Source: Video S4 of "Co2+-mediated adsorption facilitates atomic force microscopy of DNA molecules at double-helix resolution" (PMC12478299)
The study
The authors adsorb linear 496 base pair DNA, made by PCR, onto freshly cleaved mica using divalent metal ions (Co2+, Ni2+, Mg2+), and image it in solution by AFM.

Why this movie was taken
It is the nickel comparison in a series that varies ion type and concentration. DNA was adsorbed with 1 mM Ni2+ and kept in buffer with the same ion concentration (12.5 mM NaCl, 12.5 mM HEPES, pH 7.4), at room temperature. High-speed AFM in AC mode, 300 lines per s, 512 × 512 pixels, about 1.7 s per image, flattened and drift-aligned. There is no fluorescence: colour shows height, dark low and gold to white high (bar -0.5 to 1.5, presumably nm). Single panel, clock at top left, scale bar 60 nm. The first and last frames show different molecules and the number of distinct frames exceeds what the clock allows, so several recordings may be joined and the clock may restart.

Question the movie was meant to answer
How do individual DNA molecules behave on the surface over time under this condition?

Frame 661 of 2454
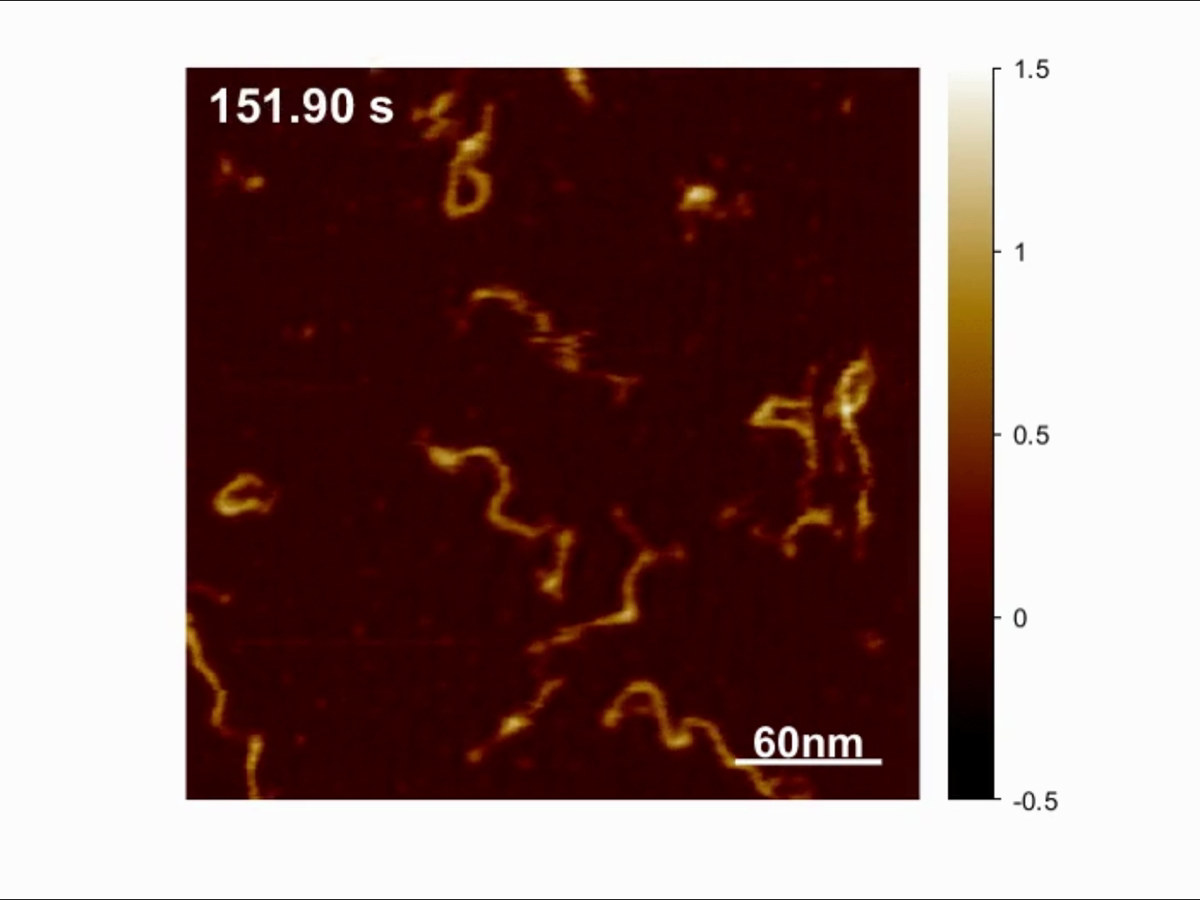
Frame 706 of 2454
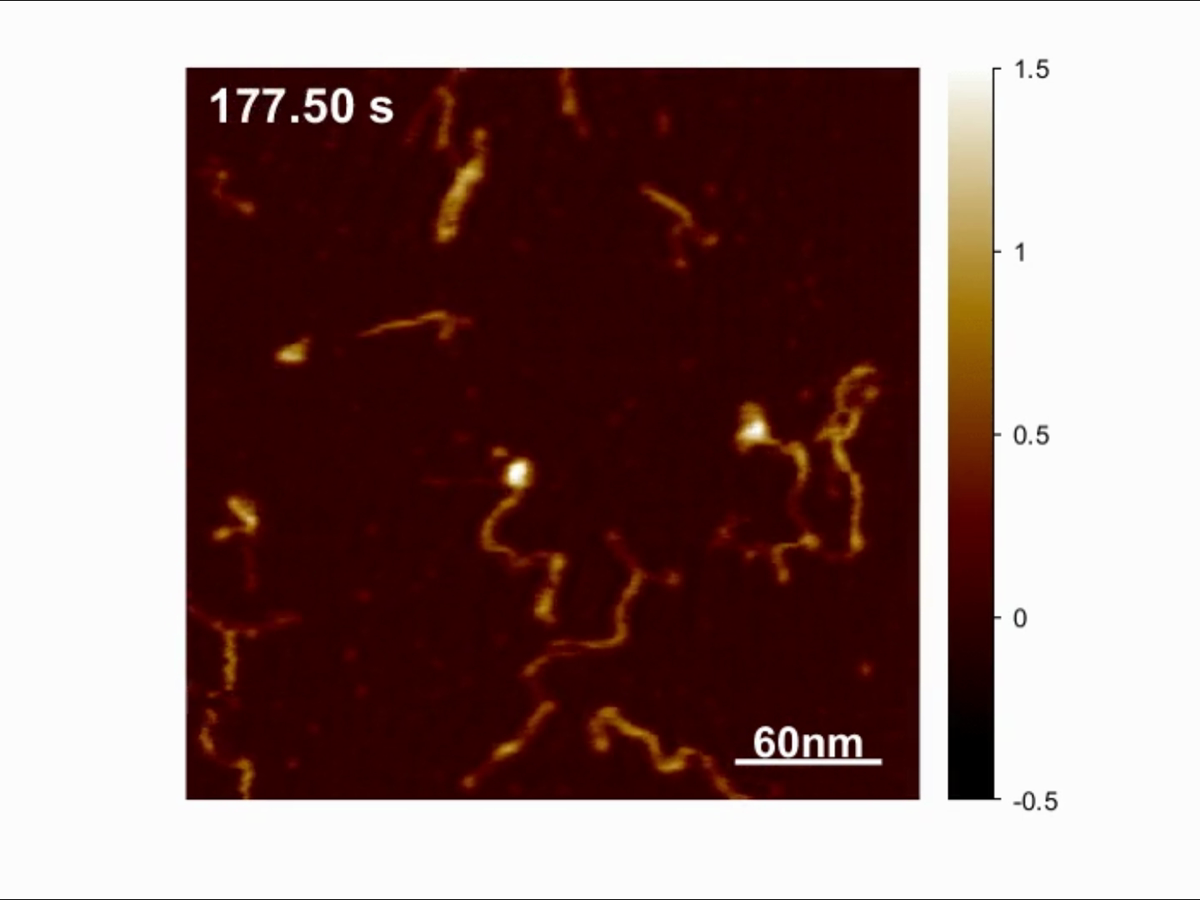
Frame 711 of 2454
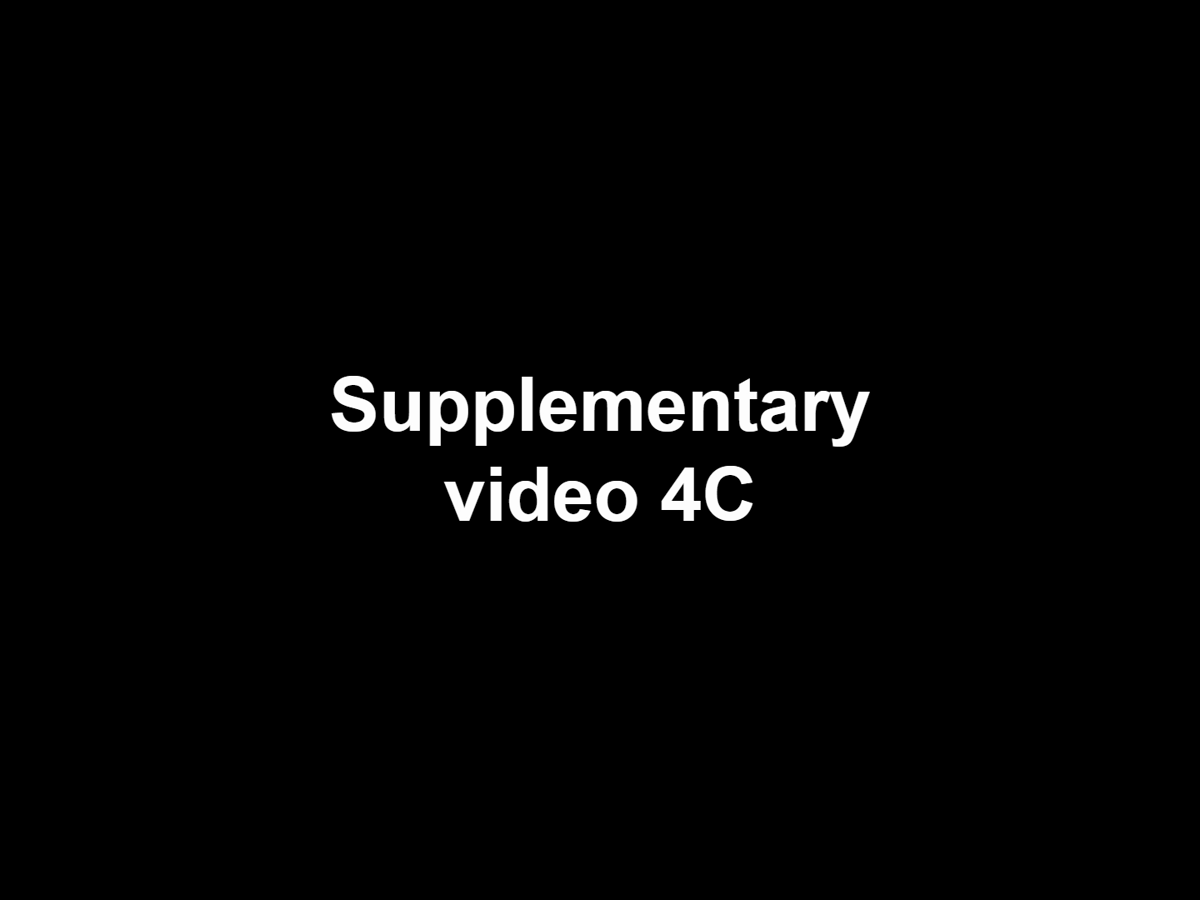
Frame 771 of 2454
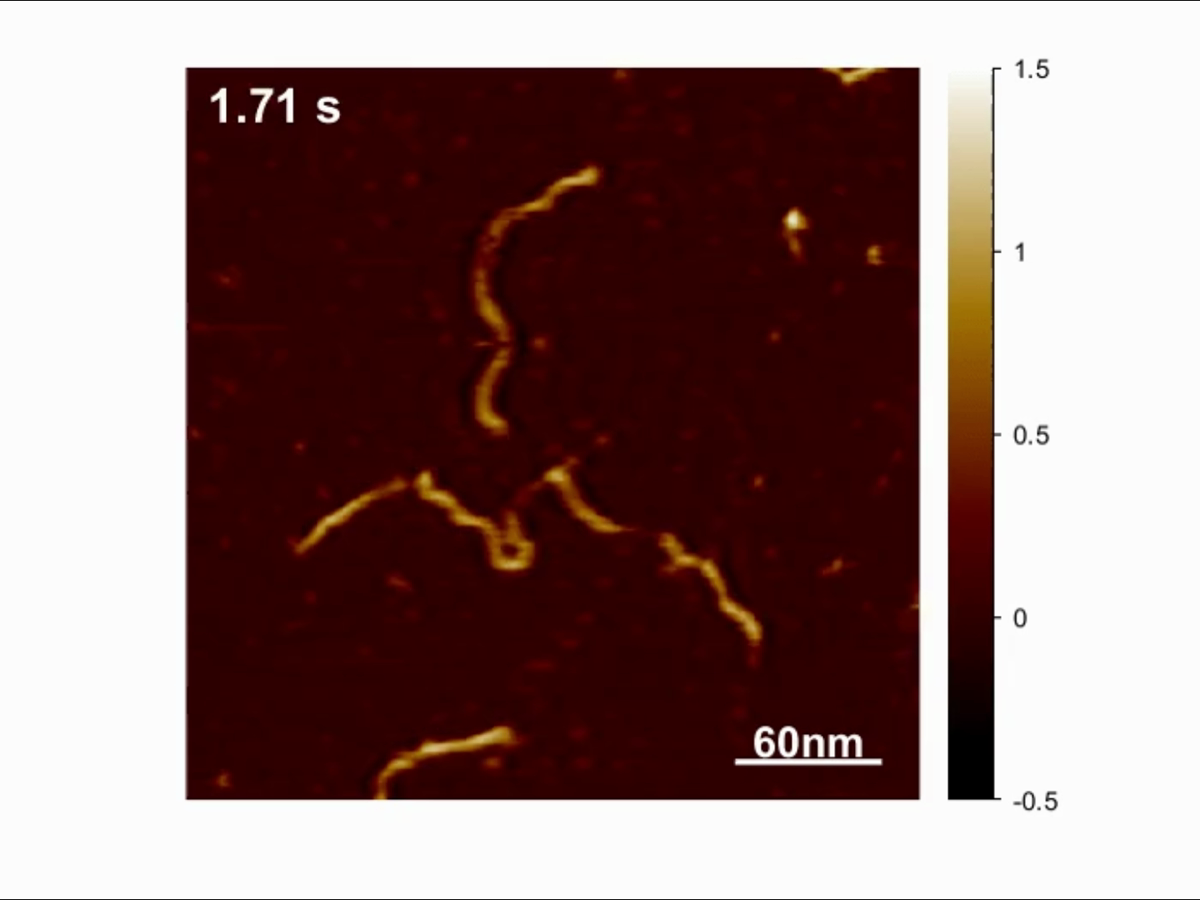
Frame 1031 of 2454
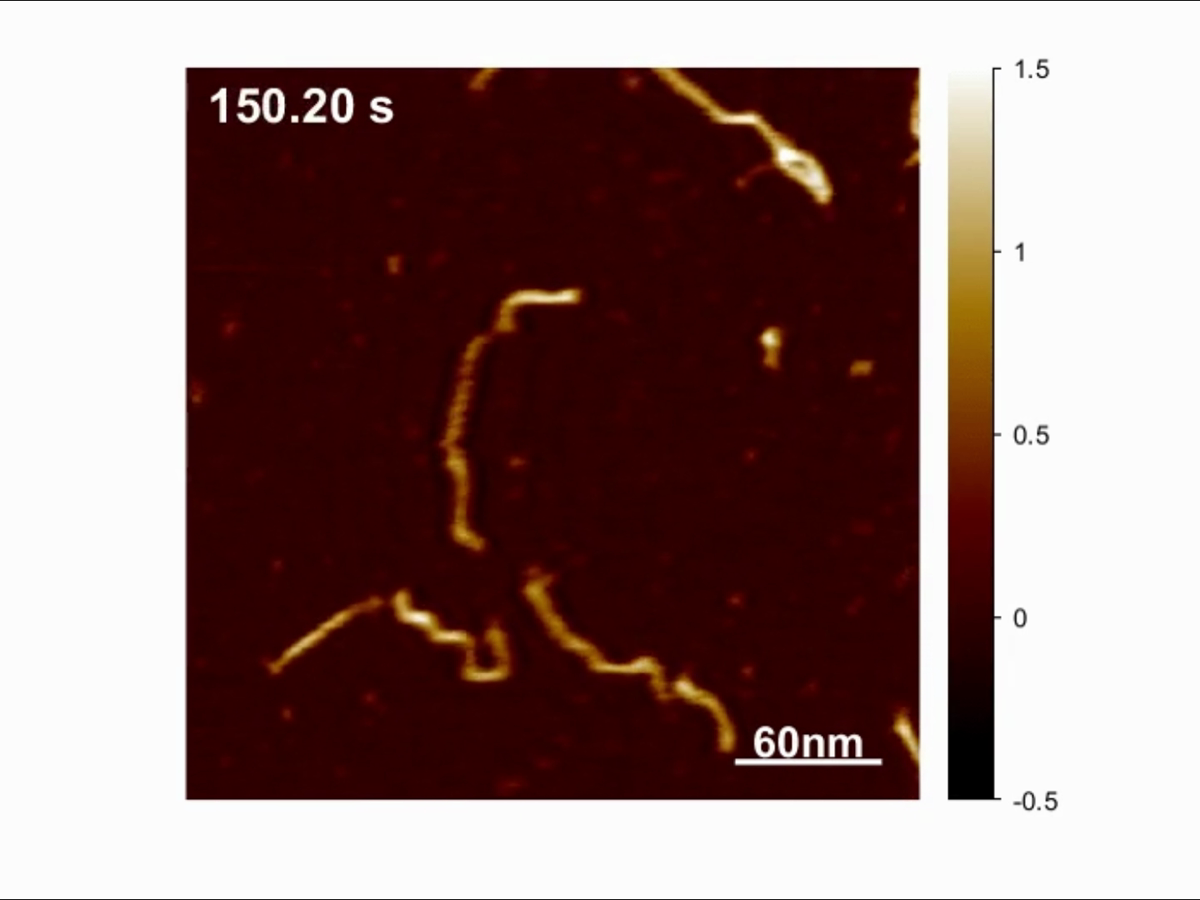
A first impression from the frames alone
Tall knobs form beside a thin, low tether on the same molecule. Seen: in several populations a length of DNA gathers into a compact knob while a neighbouring stretch becomes a faint, low line that still connects to DNA or to an anchored spot. In 4B and 4D the notes find the line slightly tilted and present in every image, which argues against a scan streak. Knowledge: linear DNA with free ends stores no lasting supercoils, so ordinary writhe should not be needed. Inference: the two features may be coupled, with one stretch collapsing (a hairpin, a loop or an ion-crosslinked fold) while the adjacent DNA is pulled thin, melted or left weakly bound. The 4B and 4D tethers are the strongest evidence for partly single-stranded DNA, but a mobile duplex would also look low.

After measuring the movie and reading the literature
Knobs and thin low tethers on surface-bound DNA
In three recordings of DNA on mica, described as held by nickel ions, one molecule each shows a tall knob beside a faint, low stretch for many images; the two start together in one case, in a mixed order in the second, and about 40 seconds apart in the third, so whether one causes the other is untested.

What cannot be settled comes first: these display-scaled images cannot tell single strand from duplex, and the tests that could (trace against retrace, force variation, gapped-DNA standards) were not available.

DNA held weakly on mica keeps some stretches fixed while others move. In 3 of 3 named molecules, one each in 4B, 4D and 4G, a tall knob and a low line share a molecule. The lines are about 0.2-0.35 nm high against about 0.7 nm for duplex, with background scatter near 0.02 nm. In 4B and 4D they persist and drift with the molecule, unlike a scan streak. The late 4C example was not the same structure.

The timing is mixed. In 4B knob and line appear in the same kept image, and the knob later grows as the line fades. In 4D the right arm becomes a 38 nm low line at 1391; the knob on its left forms about 9 s later, yet a bright cluster at the far end is present from the start. In 4G the knob is full-sized about 40 s before the line, and does not grow with it: 100-124 nm3 before, 94-105 after, lower bounds because of saturation. Coupling therefore fits at most 2 of 3 molecules and fails in 1 of 3. A low link without a knob also occurs early in 4C.

The line's nature stays open. In 4D the path is close to unchanged (124-133 before, 127-140 nm after), so taut duplex imaged low would suffice. The lines also lie near the apparent scan direction. Against this, they are smooth and stable, and 4B gains path (95 to 116-124 nm), as melted or overstretched DNA would. Molecules trace about 125 nm where 496 base pairs predict about 169 nm, so hidden slack defeats the budget.

No clear repeat was found in the 4 other movies, but one strand in S3 panel C ends at a bright spot and several detector hits were not inspected. Absence is not shown.

The source paper describes this movie only as similar in mobility to 0.25 mM cobalt; Figs 1 and 5 show no such pair. The nearest opened work, PMC8141082, reports compact protrusions and melting bubbles in linear DNA on charged films. What remains new is the time course, in three molecules on mica in liquid. The observation is confirmed; cause and strand state are untested.

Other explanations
1. Tether partly single-stranded, melted or overstretched (about 0.3). For: height about 0.25-0.45 of duplex, straight and smooth; 4B path gain; in 4D the box volume did not fall when the tether formed (about 424 to 440 nm3 averaged; box includes unrelated spots). Against: traced length about 125 nm versus about 169 nm expected for 496 bp, so up to 44 nm may be hidden slack or missing; 4D path is nearly unchanged; the height contrast has no standard. PMC9655958 could not see its 30 nt ssDNA path at all.
2. True coupling, one stretch collapsing and thinning its neighbour (about 0.15). Timing consistent in 4B (together, knob grows as tether fades) and possibly 4D (far-end cluster at 1391). Against: 4G, where knob volume does not rise; the 4D left knob comes after the tether. So timing is consistent in at most 2 of 3 and contrary in 1 of 3. Volume versus lost contour was usable only in 4G, where it went against.
3. Pure scan streak (about 0.03). Against: drift with the molecule, several scan lines wide, persistence. For: near-horizontal direction.
4. Knob is nickel precipitate or contaminant (small, not excluded). The paper reports Ni precipitates; 4D and 4G knobs arise at a bend in the molecule.

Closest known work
Nearest: PMC8141082 (opened). Linear DNA adsorbed on charged amine films shows compact protrusions read as collapsed plectonemes, and melting bubbles, attributed to lateral surface force. Same: compact structures and proposed melting in adsorbed linear DNA. Differs: static images, another surface, bubbles of 4-5 nm strand separation and not long low tethers. Left as new: the time course on mica in liquid, in 3 molecules.
PMC9655958 (opened in passages): gapped DNA and nanorings; ssDNA path not visible because low and flexible, end-to-end distance about 4-20 nm. Same: low link between duplex parts. Differs: built-in gap.
PMC7496922 (opened in passages): HS-AFM scanning disrupts streptavidin-biotin. Same: tip effects. Differs: no DNA stretching.
PMC12478299 (source, opened): mobile weakly held DNA; no knob or tether.
PMC4081069 (abstract only): overstretching and melting at 60-70 pN; not AFM imaging.

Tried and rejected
Scan streak: rejected for 4B and 4D by drift and persistence.
4B volume budget: 340-488 nm3 with scatter near the effect size, neighbours included; no result. The 4B trace at 621 ran off the molecule and was discarded.
Survey of persistent low ridges: recovered the 4D tether (6 hits) and 4C link, but many hits in 4A and 4B are clutter; its tall-feature mask did not exclude lettering, so 27 of 40 knob flags in S3 C are unreliable, though the strand there does end at a bright spot. No rates, enrichment or orientation statistics are claimed. Both main runs hit the time limit; the rest was finished in a check.
A 4G detector hit first taken as the upper molecule's low end looks in close-up like a separate faint fragment; no longer used.
The S1 C line at 893 is absent at 901 and is taken as a streak.
My first draft said the 4D tether clearly precedes any compaction; the far-end cluster at 1391 weakens that, so it is withdrawn.

